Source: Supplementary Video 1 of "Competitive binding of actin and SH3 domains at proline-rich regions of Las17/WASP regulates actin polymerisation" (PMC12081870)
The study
The authors use purified proteins, structural modelling and budding yeast to ask how the polyproline region of Las17 acts in actin polymerisation and how partner proteins, such as the adaptor Sla1, regulate it.

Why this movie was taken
It is the actin-only condition of a cell-free TIRF microscopy assay; companion videos add Las17, or Las17 plus Arp2/3. Purified rabbit muscle actin (0.5 µM in total) is mixed with Alexa488-labelled actin at 4:1 in polymerisation buffer with methylcellulose, and flowed into a chamber with a PEG-silane-coated, BSA-blocked coverslip. There are no cells. Single panel, one channel in greyscale: white is labelled actin near the glass. The paper gives a 30 s interval (its still at 900 s is frame 30); the start delay and total duration are not stated, no clock is seen in the frames supplied, and the file contains many repeated frames, so file frame number is not a reliable clock. Scale bar 20 µm.

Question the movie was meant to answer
Without added Las17 or Arp2/3, does actin assemble over time, and what are the number, growth and shape of any structures formed?

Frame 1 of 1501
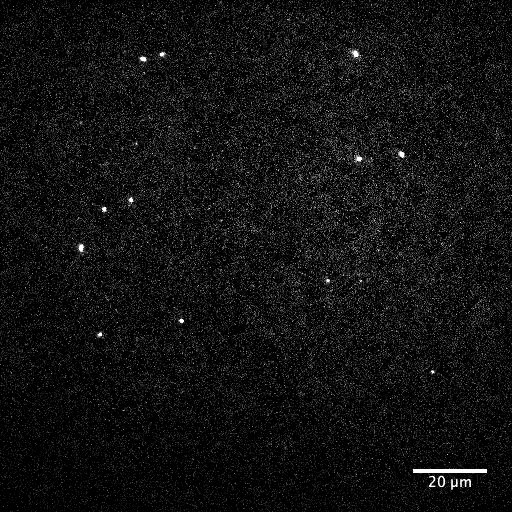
The system is purified rabbit muscle actin polymerising on its own, with about a fifth of the monomers probably carrying Alexa488. In other in vitro work, polymerisation buffer makes ATP-actin competent to assemble, but dimers and trimers fall apart quickly, so spontaneous nucleation is slow. Once a nucleus survives, elongation is favourable, fastest at the barbed end. At 0.5 µM, above the usual barbed-end critical concentration of roughly 0.1 µM, published rate constants predict growth of somewhat under 1 µm per minute. Methylcellulose crowds filaments down toward the passivated glass, where TIRF can follow them, while free monomers diffuse too fast to resolve. In yeast, Las17 and Arp2/3 help overcome the nucleation barrier; without them, this movie measures how many filaments actin starts unaided, how they grow, and whether they stay unbranched.

At this point, the actin appears still largely unassembled: no clear filaments lie near the surface, and the diffuse, grainy signal fits soluble labelled monomer plus camera noise. About a dozen compact spots stand out, scattered and unequal in brightness. They could be short filaments or seeds, but several are bright enough that small aggregates or actin stuck to coverslip defects are as likely. Whether they elongate will help tell these apart.

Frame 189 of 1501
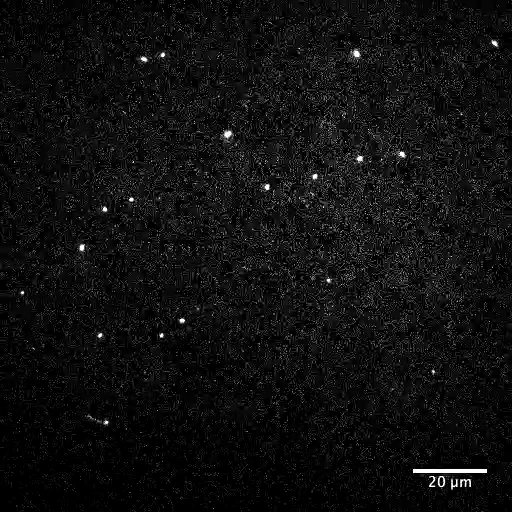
Actin has now delivered its first visible filament to the glass, so at least one nucleus has crossed the nucleation barrier. Toward the lower left, where nothing stood out at first, a bright spot appeared with a stub of about 2 µm. The stub nearly vanished, then within three file frames showed almost 5 µm of thin, unbranched, slightly curved line. Subunit addition is unlikely to make so sudden a step, and afterwards the filament gained only about 1 µm. Most of it therefore probably grew in solution and then settled into the TIRF layer, spot end first. That end later shifted by about 1.5 µm, so it is at most loosely held. Without a reliable clock the true growth rate cannot be given.

Nearly all the original spots remain compact and fixed, which favours aggregates or adsorbed actin over growing seeds. The spot count rose from about a dozen to eighteen, but newcomers appear already bright and do not elongate, and a few vanish again, so most are probably particles landing from solution. One filament in the whole field fits slow unaided nucleation.

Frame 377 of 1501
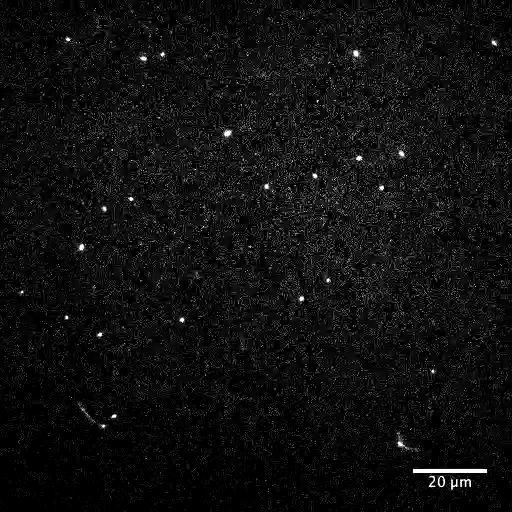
Actin is still nucleating rarely, but the few filaments that survive keep adding subunits. The first filament has lengthened from between 5 and 6 µm to about 9 µm, still thin, curved and unbranched, with its free tip extending and swinging. Its bright end shifted by about another 1 µm early on and then held still, so that end is now loosely tethered or simply carries a particle stuck to the glass.

A second filament appeared already 4–5 µm long on the left, turned, bent and then disappeared, probably nucleating in solution and diffusing in and out of the TIRF layer. Visible filaments therefore undercount the total.

A third, at the lower right, arrived as a faint line and now forms a V, with arms of about 3 and 6 µm meeting at a bright spot. The line was visible before the spot joined it and at times lay almost straight past the spot. Without Arp2/3, a filament kinked at a bound particle is therefore likelier than a branch, although two touching filaments are possible.

The original spots still do not elongate, strengthening the aggregate interpretation.

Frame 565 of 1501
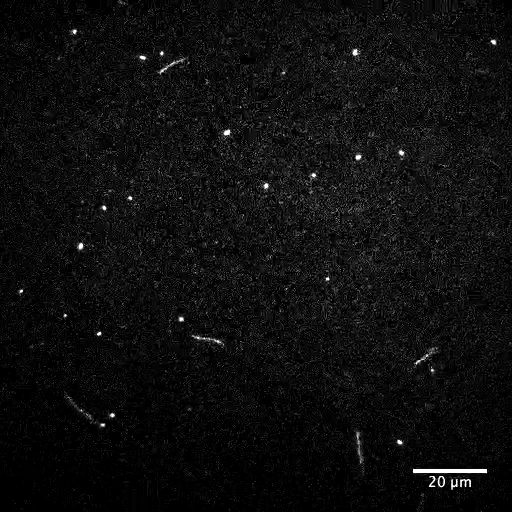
Filaments are now accumulating: five are clear near the glass, against two at the start of this interval. They are single, unbranched lines roughly 7–13 µm long. The first has lengthened from about 9 to 13 µm; its free end swings widely while its spot-bearing end holds position, renewing support for a tether there.

Most newcomers appear already several micrometres long, so they probably nucleated and grew in solution before methylcellulose pressed them into the TIRF layer. The increase therefore mixes new assembly with arrival. The filament near the centre shows both: it went from about 4 to 7 µm within a dozen file frames as it settled, then lengthened much more slowly to about 9 µm, as subunit addition would. The upper-left one looked short, reached about 11 µm, then looked shorter again; an end lifting out of the layer is likelier than depolymerisation.

The V came off its spot as one continuous curve and then vanished while the spot remained, so that contact was transient, weakening a stable branch further. Spots still do not elongate, and their number barely changes, so they are not the main filament source.

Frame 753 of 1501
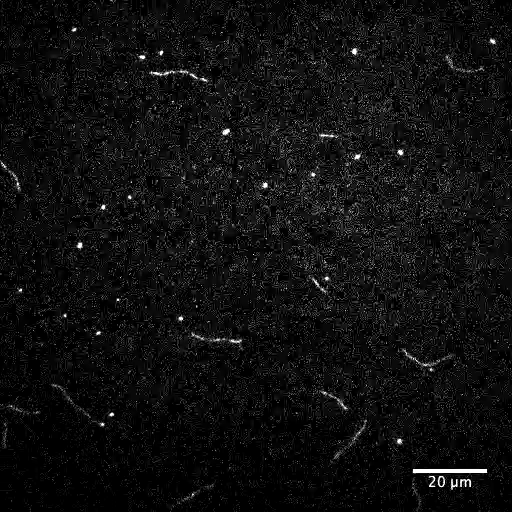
Actin is assembling faster than it is lost: filaments or visible segments near the glass rose from five clear ones to about thirteen, and established filaments lengthened. The first went from about 13 to 17 µm, still held at its spot-bearing end, and the central one from 9 to 14 µm. The clearest elongation is in the upper-right centre, where a rod of under 2 µm appeared, stayed in place and grew steadily to 4.5 µm, as expected for repeated subunit addition. Most other newcomers were already several micrometres long, so landing still contributes.

The upper-left filament appeared to shrink, then reached about 16 µm, supporting an end leaving the TIRF layer rather than depolymerisation. A filament beside the central one looked briefly branch-like, then vanished, favouring chance contact. The right-hand filament drifted against a compact spot and now bends past it as one continuous curve; this is a different spot from the one at the earlier V, and again a filament touching a particle rather than a branch.

The compact spots remain inert, and no persistent branches have formed.

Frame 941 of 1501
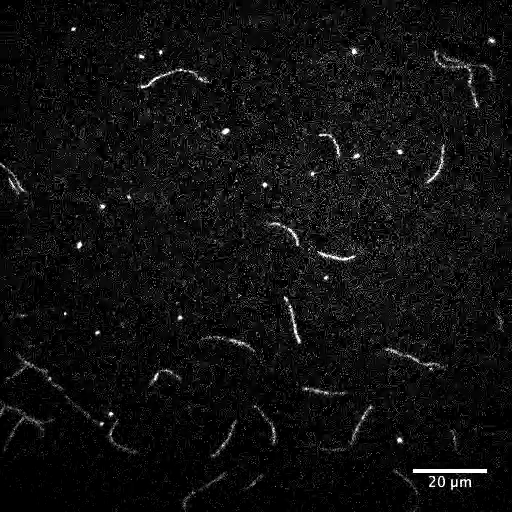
Actin has now built up a population of long filaments: about two dozen filaments or segments lie near the glass, up from about thirteen. Elongation is clearest in the upper-right centre, where one end of the short filament stays put while the other extends and swings, taking it from 4.5 to about 9 µm. The filament above centre grew from about 6.5 to 10 µm after landing. Short and long filaments gain at a similar pace, roughly 2.5 µm per 100 file frames, as expected if subunits add mainly at one end. Others appeared already about 10 µm or longer, so they probably assembled in solution; the rising count still mixes nucleation with delayed arrival.

Crowding now makes filaments meet. The first filament reached about 20 µm, then was met by a separate segment near its free end. The resulting line of nearly 30 µm was brighter where the two lay together and at times splayed into two ends, so it is overlap rather than end-to-end annealing. At the left edge, a short filament drew alongside another, as methylcellulose can promote. The T-shape at upper right formed when a long filament joined another, and its angle keeps changing, favouring contact over branching. Nearly all spots remain inert, although the one at upper-right centre has become slightly elongated.

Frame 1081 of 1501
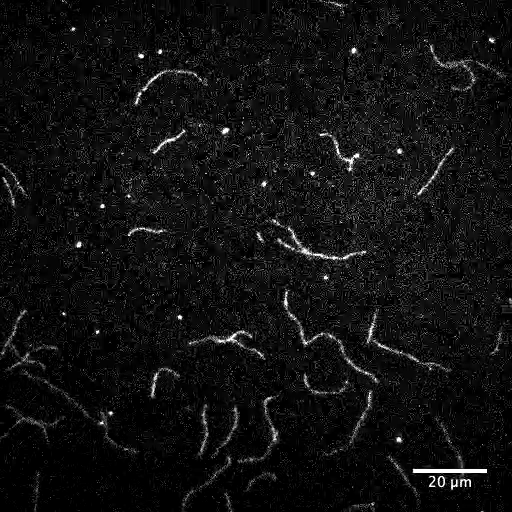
Actin elongation continues, and filaments are long enough to contact one another often. Those traceable throughout lengthen: the upper-left filament from about 20 to 25 µm, the right-hand one from 11 to 15 µm. Monomer therefore probably remains above the critical concentration. Roughly thirty filaments or segments are now visible, but newcomers near 10 µm still suggest assembly in solution before landing.

The central Y formed when two separate filaments met, so it is a contact, not a branch, although it has persisted. Its lower partner doubled from about 10 to 20 µm within some 15 file frames, one end creeping outward while the other stayed put. That is far too fast for subunit addition, and no second piece appeared, so the rest of the same filament was probably settling into the TIRF layer; it then lengthened slowly to about 25 µm. Below, a long newcomer touched another filament's end, separated and touched again, arguing against annealing there.

The spot at upper-right centre has become line-bearing: a line with its base on the spot lengthened gradually to 3–4 µm before a neighbouring filament reached it. Gradual lengthening at roughly the pace of ordinary elongation favours growth from a seed there, or from a very short captured filament.

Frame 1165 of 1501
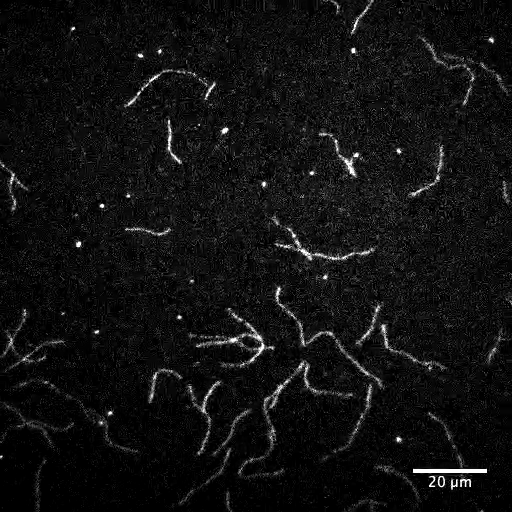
Actin keeps elongating, so monomer probably still exceeds the critical concentration. Four filaments traceable throughout gained roughly 2–3 µm each: the right-hand one went from 15 to 18 µm, the central Y's lower partner from 25 to about 28 µm, and the two short left-hand ones from about 10 to 12–13 µm.

The bigger change is crowding, as filaments land among others and form crossings that imitate branches. The central Y now looks like an X: the upper partner's tip protrudes past the junction, which supports two crossing filaments over a branch. The tangle to the lower left of it formed when a curved filament appeared abruptly across an existing fork, and its arms keep rearranging. Nearby, a second line first lay as a bright doubling over the end of a long filament, then extended about 10 µm beyond it within a dozen file frames and now partly splays from it, so it is a landed, overlapping filament rather than an annealed extension.

End-to-end contacts below centre and at lower right opened; the first touched again, so these joins are weak. Nearly all spots remain inert.

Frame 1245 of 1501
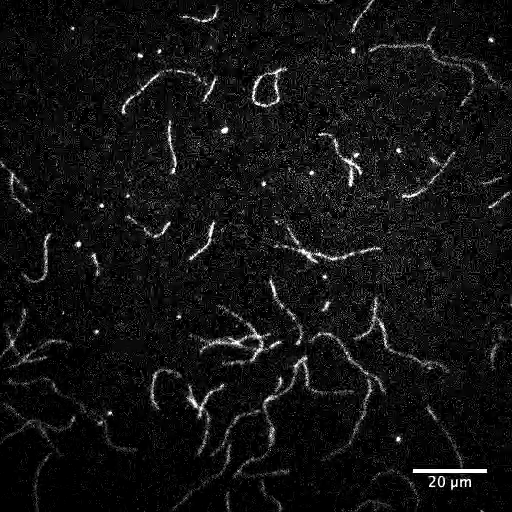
Actin is still elongating, so monomer probably still exceeds the critical concentration. The two left-hand filaments grew by about 2 µm each, to 14–15 µm, the central crossing's lower partner reached about 29 µm, and the short filament beside the upper-left arc lengthened in place from about 4.5 to 6.5 µm. These gains match the earlier pace of roughly 2.5 µm per 100 file frames, so elongation shows no slowing.

Roughly forty filaments or segments now lie near the glass, many having landed preassembled. At upper centre, a single filament can be followed as it settles: a piece of 3–5 µm became a 13 µm arc, then a U, and then a loop of about 27 µm when one end met the other, all within some 25 file frames. Subunit addition cannot do this, and no second piece appeared, so the rest of the filament probably came down into the TIRF layer and touched itself.

At upper right, a line appeared, lengthened to about 16 µm and met an existing filament, whose tip still projects past the junction. Near the line-bearing spot, overlapping filaments splayed into a cross. Both favour contact over branching.

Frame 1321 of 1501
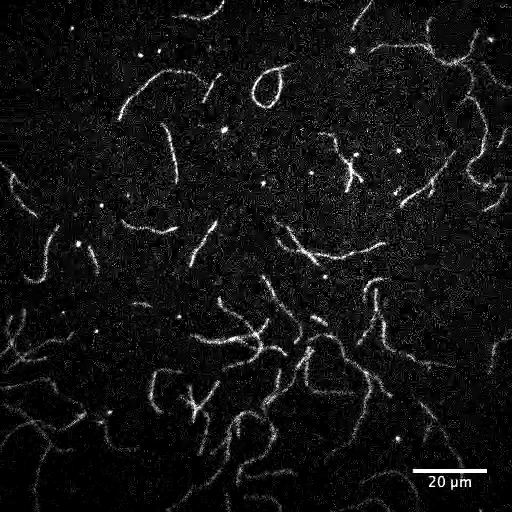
Actin is still elongating at its earlier pace. The filament below the upper-left arc grew from about 14 to 16 µm, and the short one beside the arc from 6.5 to 9 µm. Similar gains at short and long filaments fit addition at one fast-growing end, with monomer not yet obviously depleted. Near the centre, an untethered rod repeatedly changed orientation while lengthening from roughly 2.5 to 4 µm, so surface attachment is not needed for growth.

Delivery continues too: a line of over 20 µm came into view along the right edge, spreading from a short piece within about 20 file frames, too fast for subunit addition.

The junctions keep behaving as contacts. The right-centre fork opened into two filaments, then closed again, while the short filament touched the arc's end and separated. On the right, a branch-like prong formed only after loose segments drifted beside the filament. Even the loop opened: one arm drew away from the junction, vanished over several micrometres, probably by lifting off the glass, and then returned to close it. So the loop is one filament held to itself by a weak, reversible contact.

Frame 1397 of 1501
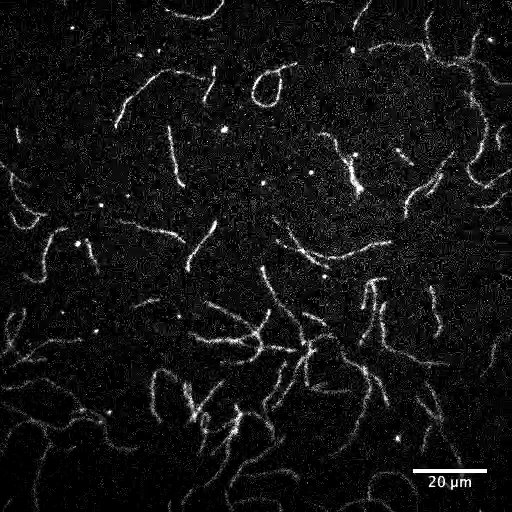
Actin is still elongating, with no clear sign of monomer depletion. The untethered rod near the centre went from about 4.5 to 7 µm, and the small filament to its left from about 4.5 to 7.5 µm while turning. The one beside the bright left-hand spot gained about 2 µm. The loop's tail also lengthened by roughly 2 µm while the ring kept its size, as expected if one filament touches itself and grows from its projecting end.

Side-to-side association is now clearer. The cross by the line-bearing spot closed into one thick, bright line, so its filaments probably lie in parallel, helped by methylcellulose crowding. Meanwhile, the right-centre fork reopened into two filaments, showing again that contacts are reversible.

At right centre, a loose 3 µm segment moved beside a compact spot, lengthened to about 6 µm and ended up touching it. Because it was free before it touched, this line was captured and did not grow from the spot, unlike the line at upper-right centre, which emerged gradually from its own spot. A 14 µm newcomer nearby again suggests landing.

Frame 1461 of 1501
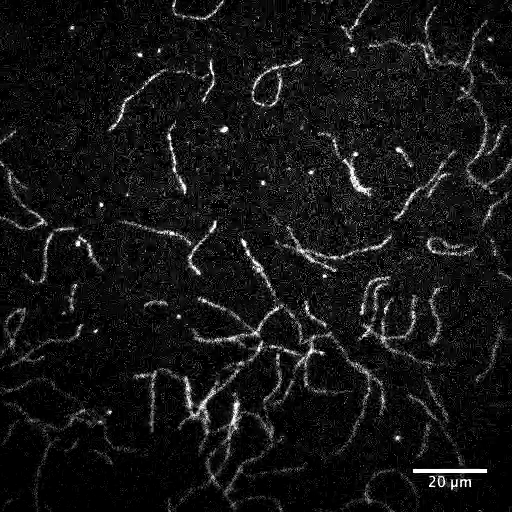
Actin is still elongating while its longer filaments increasingly link into a loose, reversible network. The filament below the upper-left arc lengthened from about 16–17 to 19 µm, and the short one beside the arc from roughly 9–10 to 12 µm. Continued gains argue against obvious monomer depletion. The loop's tail grew a little while its ring kept its size.

Below centre, the curved filament's free tail swung into line with a nearby segment, joining two tangles, and its upper prong then met another long filament. A separate piece came down beside that filament's tip, turned and vanished for a moment, then joined it, adding about 8 µm with a bright overlap. A second filament has therefore landed there and lies over the first, rather than annealing to its end.

Collision also explains new branch-like shapes: at lower left, a loose segment drifted onto an arched filament to form a T. At right centre, one fork opened into two side-by-side hooked filaments, while a nearby U formed when an arm appeared and spread within about ten file frames. The parallel bundle briefly frayed at its end but held together. A folded filament to the right appeared within this interval, too long for subunit addition alone.

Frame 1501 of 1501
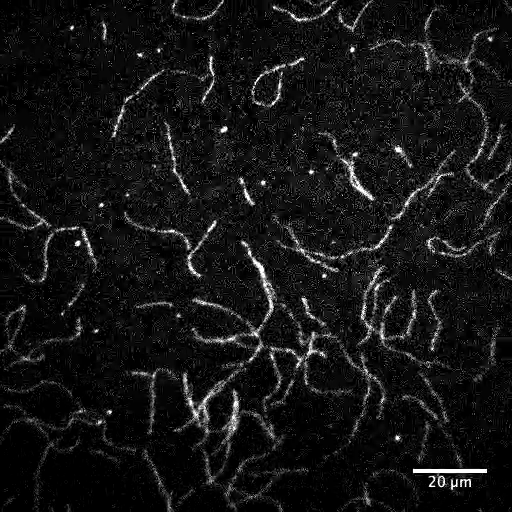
By the end, actin alone has built dozens of long, flexible filaments that cross and bundle, still without a branch that can be told from a contact. Elongation is harder to isolate over this short interval: the filament below the upper-left arc gained perhaps 1 µm, about what the earlier pace predicts, and the loop's tail little. Much of the new polymer arrived by landing: a curve nearly 20 µm long appeared at the top edge, and a centre segment went from about 2 to 7 µm between successive views, too fast for subunit addition.

Above the central tangle, the bright overlap lengthened down its filament to the junction and briefly split into two strands, so two filaments are zippering side by side. At left, a filament left its bright spot and met the arch's end, so that spot was not a fixed seed. The long central curve and its right-hand neighbour swung end to end, but their tips stayed distinct and drew out of line again, so they touched or nearly touched without annealing.

Unaided actin therefore assembles, but through rare nucleation and linear growth, with spots largely inert.

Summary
Purified actin assembles in two steps: a slow, unfavourable nucleation, then favourable subunit addition to the few nuclei that survive. Times are file frames, because the clock is unreliable. At frame 1 the actin was almost all unresolved monomer, with about a dozen compact spots. One filament had landed by frame 189, and five unbranched ones of about 7–13 µm lay near the glass by frame 565. Counts then rose to about thirteen (753), thirty (1081) and forty (1245), and total visible filament length grew about 30-fold between frames 565 and 1501. Isolated filaments, short or long, gained about 2.3–2.8 µm per 100 frames, as end-addition predicts, with no slowing and so no sign of monomer depletion. Many newcomers arrived already long, unrolling into view within a few frames, so they probably grew in solution and were then pressed into the TIRF layer by methylcellulose. From about frame 941, crowding made filaments cross, touch and sometimes bundle. Most spots stayed inert, so they are probably aggregates or adsorbed actin; one, at upper-right centre, extended a line and may have been a seed.

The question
Yes, actin assembles over time without added Las17 or Arp2/3. Frames 1, 565, 1081 and 1501 show the change from almost no filaments to dozens of long, flexible ones. Growth is best seen in filaments that stayed in view, such as the one below the upper-left arc, which went from about 14 to 19 µm between frames 1245 and 1461. No persistent branch could be told from a contact: several junctions opened, slid or rearranged. In the companion with Las17 and Arp2/3, side filaments visibly sprout, lengthen and stay attached, so branching of that kind would have been recognised here. The answer is clear for assembly and shape, and for a constant relative growth rate, but partial for nucleation number, because landing adds filaments, and for absolute rate. Published rate constants (PMC4375888) predict about 0.7 µm per minute at 0.5 µM, so 100 frames would be roughly 3.5 minutes if they apply; that is a guess.

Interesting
1. Some filaments zippered into parallel bundles (by the upper-right-centre spot, frames 1397–1501, and above the central tangle, frames 1462–1501), while other contacts reopened. In other work methylcellulose alone bundles actin at 0.2% or more (PMC2443286), so crowding is the likely cause here. I am confident of the bundling, less so of its cause. Varying methylcellulose, and adding filaments in a second label, would test this and separate overlap from annealing.

2. A loop about 8–10 µm across formed as one filament settled onto the glass, opened briefly near frame 1273, then closed and kept its ring to frame 1501 while its tail grew. With a persistence length near 10 µm in other work, bending should favour opening, so surface sticking, self-adhesion or crowding may hold it. That it is one filament is well supported; the mechanism is a guess. Changing the passivation or methylcellulose, or severing the ring by laser, could test it.

3. Several filaments lengthened by 10 µm or more within some 15–25 frames, tens of times faster than steady growth, as hidden parts came down. This shows a pool of filament above the TIRF layer, and I am fairly confident of it. Bulk pyrene assays, imaging at several depths, or counting after phalloidin stabilisation could show how far TIRF undercounts nucleation.

